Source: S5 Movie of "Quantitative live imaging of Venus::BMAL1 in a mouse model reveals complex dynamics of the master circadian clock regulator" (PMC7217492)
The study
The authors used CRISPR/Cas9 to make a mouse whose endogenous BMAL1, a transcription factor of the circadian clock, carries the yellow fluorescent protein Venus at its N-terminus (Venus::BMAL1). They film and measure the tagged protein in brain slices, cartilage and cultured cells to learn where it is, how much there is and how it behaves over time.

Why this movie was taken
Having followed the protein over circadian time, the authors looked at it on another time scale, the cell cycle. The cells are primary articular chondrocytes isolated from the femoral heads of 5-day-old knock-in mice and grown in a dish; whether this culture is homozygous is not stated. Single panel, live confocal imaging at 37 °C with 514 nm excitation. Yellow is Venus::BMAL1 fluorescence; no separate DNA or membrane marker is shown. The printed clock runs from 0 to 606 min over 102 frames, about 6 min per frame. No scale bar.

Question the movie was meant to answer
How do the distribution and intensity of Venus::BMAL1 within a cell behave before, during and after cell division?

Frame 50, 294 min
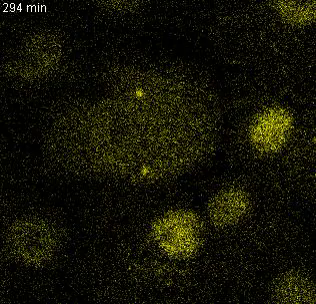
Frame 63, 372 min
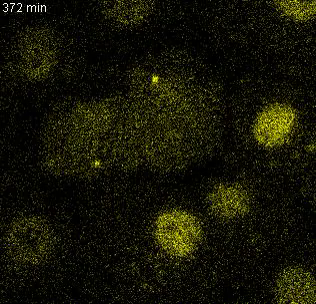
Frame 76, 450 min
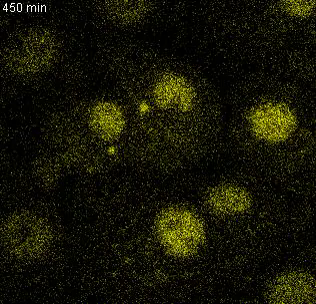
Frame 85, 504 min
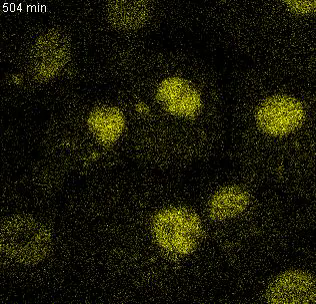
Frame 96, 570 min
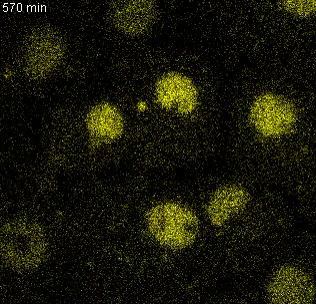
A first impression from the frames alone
Nuclear BMAL1 refilling starts about 45 min after the daughters separate and takes two to three hours more. Seen: a wide gap separates the daughters by 330 min, yet Venus::BMAL1 stays nearly uniform until about 372 min. It forms a soft patch in the left daughter by 378 min and is clear in both by about 390 min. The left nucleus nears a plateau around 504 min and the right around 552 min, while the cytoplasm dims. Established: in many cells the envelope reseals and classical import resumes within minutes of anaphase, and BMAL1 can enter nuclei without CLOCK (PMC8983044). Inference: something specific may hold BMAL1 back, such as lingering mitotic phosphorylation, cytoplasmic anchoring, or low import capacity in small new nuclei. E-box transcription could then restart late, and each division would leave a low-BMAL1 window lasting hours. Caveats: one division and one focal plane. The first patches have soft edges, so nuclei dropping into focus could add to the apparent delay, although cytoplasmic dimming argues for real import.

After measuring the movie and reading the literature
BMAL1 refills daughter nuclei slowly after division
In the two cartilage-cell divisions examined, the clock protein BMAL1 stayed spread through both daughters for about 35-50 minutes after the cell pinched in two and then filled the new nuclei over roughly one to two and a half more hours; the paper already describes the delay, and whether it is special to BMAL1 was not tested.

What could not be tested comes first: this material has no DNA or envelope marker, no z-stack and no control cargo, so it cannot show why BMAL1 returns late or whether other proteins are late too.

When a cell divides, its nuclear envelope opens and nuclear proteins spill out, to be re-imported afterwards. In the main movie the nucleus loses its signal between 288 and 294 min, cleavage is visible at 324 min and a wide gap at 330 min. With bright puncta masked, the nucleus/cytoplasm ratio first stays above baseline plus three standard deviations from 372 min, in both daughters. That supports the stated 45 min. Half the rise is reached at 411-443 min and 90% at 470-543 min, depending on daughter and drift correction. Neighbours brighten by 11-19%; corrected, filling takes about 1.6-2.4 h, somewhat less than the two to three hours claimed.

The lag is not perfectly clean. Intensity at the nuclear positions creeps upward before 372 min, and fitted curves place the first 10% at 344-352 min. Slow entry from soon after cleavage is not excluded.

A focus change would predict a cytoplasm already emptied before nuclei appear. Instead cytoplasm is still high at onset and falls as nuclei brighten, and signal over each daughter's region rises only 8% and 11%. Redistribution fits best.

S4 Movie holds one further clear division. Its nucleus disperses between frames 193 and 194, cleavage shows at 198, and patches brighten at 204-205, about 36-42 min later. Half-refilling comes 83 and 100 min after dispersal, faster than in the main movie. One daughter's total is nearly flat; the other rises about 20-24%, so some added signal is possible there. In all, 4 of 4 daughters from 2 of 2 divisions show late, gradual refilling, with variable duration.

The mechanism remains open. Pores in HeLa cells are essentially complete 15 min after anaphase onset, and BMAL1 enters fibroblast nuclei within 20 min of dexamethasone, but these are other cells and conditions. General slow import would look the same as a BMAL1-specific hold. Effects on clock transcription are speculation.

The source paper already says that nuclear signal re-emerged after about 90 min, with cytoplasm high for another 30-40 min, and Fig 3G shows this same division. My onset, 81 min after dispersal, is the same finding counted from a different event. This check adds half-times, a conservation test and a second division. It is a real event, already in print; an NLS-tagged red protein in the same cell would settle the interpretation.

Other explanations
1. Nuclei dropping into a single focal plane. For: soft first patches, no DNA marker, no clear chromosome hole visible. Against: signal per daughter conserved and cytoplasm dims with the nuclear rise, in 2 of 2 divisions. Probability that it explains most of the lag: 0.1; it may shift onset by a few frames.
2. General slow recovery of import, late envelope re-formation, or small nuclei with few pores in these cells. The decisive test, an NLS reporter in the same cell, does not exist in this data. Probability 0.55.
3. BMAL1-specific hold (mitotic phosphorylation, anchoring, partner). For, only indirectly: pore assembly is essentially complete 15 min after anaphase onset in HeLa cells (PMC9849139); BMAL1 moves to nuclei within 20 min of dexamethasone in fibroblasts (PMC12830586). Against: other cells and conditions; BMAL1 rise is gradual with early creep, as plain slow import would give. Same decisive test missing. Probability 0.2.
4. New synthesis or gain drift as the main cause. For: controls +11-19%, S4 daughter b +20-24%. Against: these are far below the three- to fourfold nuclear rise, and cytoplasm falls. Probability 0.03; drift does lengthen the apparent plateau.

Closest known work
Nearest: PMC7217492 (opened, source). Same cell, same approximately 90 min re-emergence, same persisting cytoplasm. Left as new: half-times, per-daughter signal conservation, and one repeat division in S4. These are refinements.
PMC9849139 (opened, matched passages): HeLa postmitotic pore assembly essentially complete 15 min after anaphase onset, interphase-type assembly plateaus after 100 min. About pores, not BMAL1 import.
PMC12830586 (opened, about 12,000 characters; word search for mitosis and cell division gave no match): BMAL1 nuclear accumulation within 20-40 min of synchronising stimuli in fibroblasts. Not about division.
PMC8983044 (opened by word search only): no match for mitosis, cell division or nuclear import; the first reader's claim about entry without CLOCK was not checked.
PMC10250243 (search listing only, not opened): HSF1 and HSF2 appear excluded from mitotic chromosomes; not about return to the nucleus.
PMC2265580 (recalled from memory): not available.

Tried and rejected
- Chromosome-shaped hole in mitotic cells to locate chromatin: none clear by eye; the minimum statistic was dominated by cell edges. Undecided.
- Lag-exponential fits gave lags to 370 (left) and 365 min (right, pulled by a bright punctum). Replaced by punctum-masked ratios and sigmoid fits; sigmoids have no true lag, so their 10% points are early by construction, but they do not exclude early entry.
- Automated search for divisions in S4 mostly caught debris and drifting cells; sheets every 8 frames gave one usable division. The candidate near frame 18 was not a division.
- PubMed Central searches gave no paper on BMAL1 re-import after mitosis other than the source.

